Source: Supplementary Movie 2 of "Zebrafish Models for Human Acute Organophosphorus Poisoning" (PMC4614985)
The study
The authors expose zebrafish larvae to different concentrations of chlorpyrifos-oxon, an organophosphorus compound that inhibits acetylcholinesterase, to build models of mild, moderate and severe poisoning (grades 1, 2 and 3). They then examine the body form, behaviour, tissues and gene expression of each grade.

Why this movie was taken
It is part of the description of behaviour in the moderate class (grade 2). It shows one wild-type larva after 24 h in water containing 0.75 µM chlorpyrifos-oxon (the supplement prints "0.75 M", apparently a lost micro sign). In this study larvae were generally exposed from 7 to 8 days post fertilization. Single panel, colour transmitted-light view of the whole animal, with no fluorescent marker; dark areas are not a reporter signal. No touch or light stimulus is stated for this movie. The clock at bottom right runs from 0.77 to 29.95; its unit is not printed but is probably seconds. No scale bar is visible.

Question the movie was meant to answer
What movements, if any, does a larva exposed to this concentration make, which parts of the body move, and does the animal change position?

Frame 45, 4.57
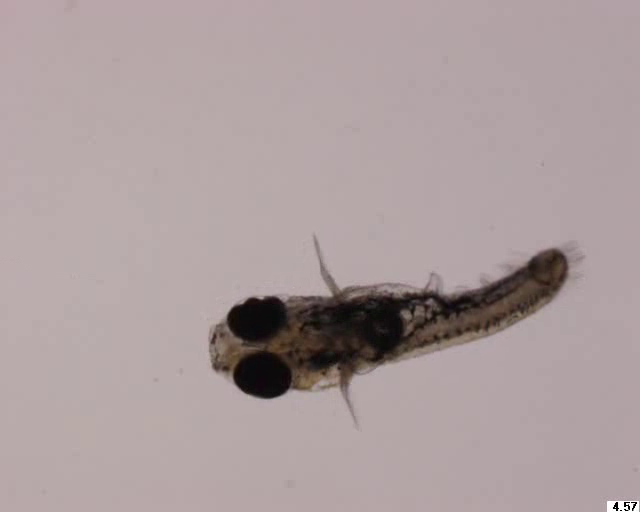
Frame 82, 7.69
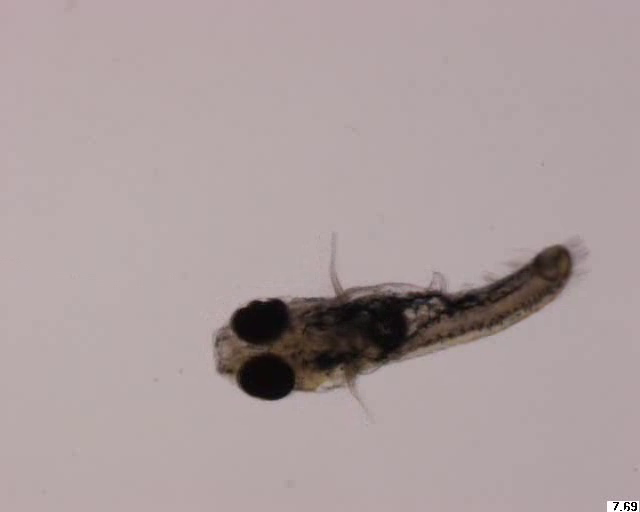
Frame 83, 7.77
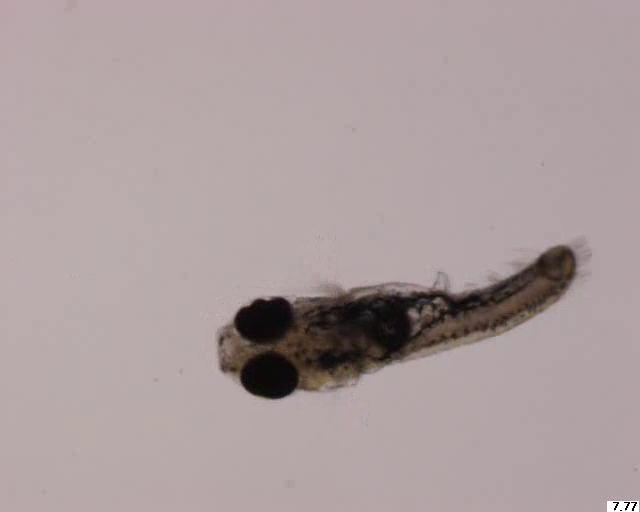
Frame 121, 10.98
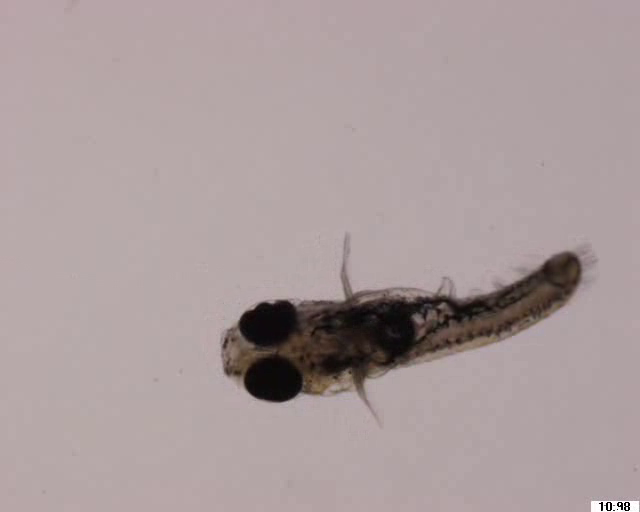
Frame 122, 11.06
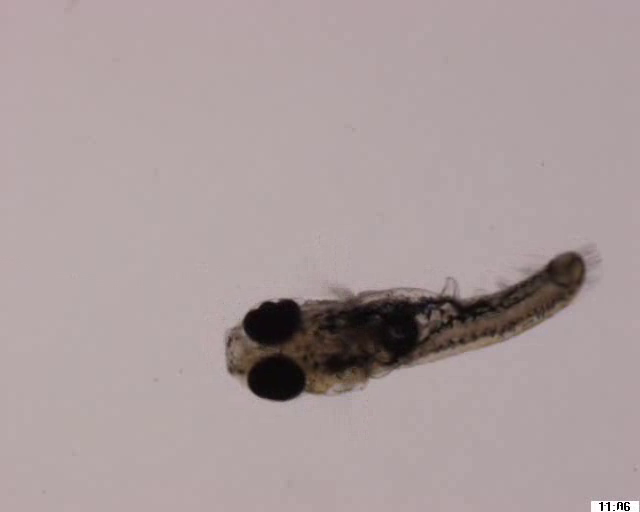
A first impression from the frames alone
Pectoral fins fire spontaneous bouts while the trunk makes no swimming stroke. Seen: both fins repeatedly go from sharp to a headward blur (for example frames 10, 83, 122, 178), seven times before the probe and four full times after it. Trunk and tail never show alternating bends. Established: fin and axial muscles both use nicotinic transmission, so uniform block or desensitisation should weaken both. Inference: axial fibres may be hypercontracted while fin junctions are spared, or trunk drive may be lost centrally. The background does not predict which motor output survives.

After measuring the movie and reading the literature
Poisoned fish larva rows fins, trunk stays stiff
One zebrafish larva poisoned with chlorpyrifos-oxon flicks both front fins every one to three seconds and slips slightly backward while its stiff trunk makes no visible swimming stroke, which is essentially what the authors' own legend says of this movie.

What cannot be tested comes first. There is no untreated control movie, no nerve recording and no fin-muscle histology that I found, so neither "increased" fin movement nor the cause of fin sparing can be settled here.

Chlorpyrifos-oxon blocks acetylcholinesterase, and at moderate doses the larval trunk becomes short and stiff. The first reader noticed that in Movie 2 the pectoral fins keep working while the trunk does not swim. This is correct for one larva: 12 of 12 fin bouts, seven before the probe and five after it (one small), pass without a visible swimming stroke. Over the first 191 frames trunk and tail angles vary by about one degree, with no alternation. The probe period was viewed but not tracked; curved outlines at frames 230-231 occur with the probe at the head and are gone at 232.

Both fins flick headward together and drift back slowly. Each of the 11 full bouts shifts the head 3-6 pixels toward the tail; the small bout moves it 0.5 pixel and non-bout windows at most 1.3. The creep is therefore backward.

Some measurements speak against a fully silent body. Length falls in 7/7 pre-probe bouts, narrowly beyond all time-shifted controls, and a same-sign joint change of about one degree accompanies them. After the probe the tail segment also shortens. A test of the head shows snout-to-eye length rising in 12/12 bouts and, before the probe, eye separation falling in 7/7. That favours tilting of the body, with jaw movement possible, over axial contraction.

Movie 1, at 1.5 uM, shows no bouts in three larvae, but its undisturbed stretch is about one bout interval long.

The likeliest explanation is that hypercontracted axial muscle cannot bend while fin muscle and its drive survive. The paper supports the axial half: shortened trunk and slow fibres, disorganised fast fibres, brain histology like control, rescue by pralidoxime. Normal histology does not prove normal drive, so loss of central axial drive remains open. The first reader's mechanism offered both alternatives, and the movie cannot choose.

The legend states creeping, increased fin and jaw movements, and axial stiffness preventing trunk movement "in this larva"; the Results repeat the creeping and fin movements. Healthy larvae can also move both fins together. The finding is real and already in the source paper; only bout timing and backward direction are added.

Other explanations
1. Loss of central axial drive with fin drive intact, about 12%. For: the movie cannot separate drive from contractility. Against: shortened, disorganised axial fibres; brain histology like control, which is only weak evidence.
2. Ordinary fin-only behaviour of a resting larva, about 7%. For: healthy larvae can move both fins in unison and fins serve skin exchange; no control movie. Against: paper calls the movement increased and the larvae unable to swim.
3. Fast axial bends hidden between frames, about 3%. Against: fins blur in bout frames while the trunk outline stays sharp; bends faster than the ~0.085-unit interval are not fully excluded.
4. Fins moved passively by water, about 3%. Against: simultaneous headward strokes before any probe, each full one stepping the body. The slow return may be passive.
For the small shape change: out-of-plane rotation is favoured over contraction. In 12/12 bouts snout-to-eye length rises 0.7-3.5% while eye-to-tail length falls, and before the probe eye separation falls 0.6-3.0% in 7/7. Jaw movement could also lengthen the snout.

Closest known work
PMC4614985 (source, opened in passages): the nearest; same larva, same fin-versus-trunk contrast stated in words. Left over: bout timing, tailward direction of the step, and small shape change, all from one animal.
PMC4882348 (opened, passages): same group's gene-expression follow-up; repeats axial hypercontracture in the moderate class; the passages returned do not mention pectoral fins.
PMC3281131 (opened, passages): healthy larvae abduct both fins in unison in long-latency startles, with a tail bend, and after prey strikes.
PMC4097112 (opened, passages): larval fins alternate with the body axis in slow swimming and serve skin exchange; here they move together without bends.
PMC11395142 (opened, passages): accordion mutant, disease model of impaired muscle relaxation; fin sparing not mentioned in the passages returned.
PMC13520728 (abstract only): backward, fin-driven movement in cichlid larvae.

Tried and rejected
First tracker mistook the swim bladder for an eye, replaced. Automatic joint-jump detector found 0 of 7 pre-probe bouts and 3 post-probe ones: too strict; onsets come from blur runs and the angle kymograph. My earlier statement that shortening lies mainly in front of the swim bladder is withdrawn: it fits pre-probe bouts, but after the probe the tail segment shortens more. Weak axial contraction was demoted after the tilt test. Tail jump at 338-339 rejected after viewing the frames. Bend at 230-231 rejected as spontaneous.

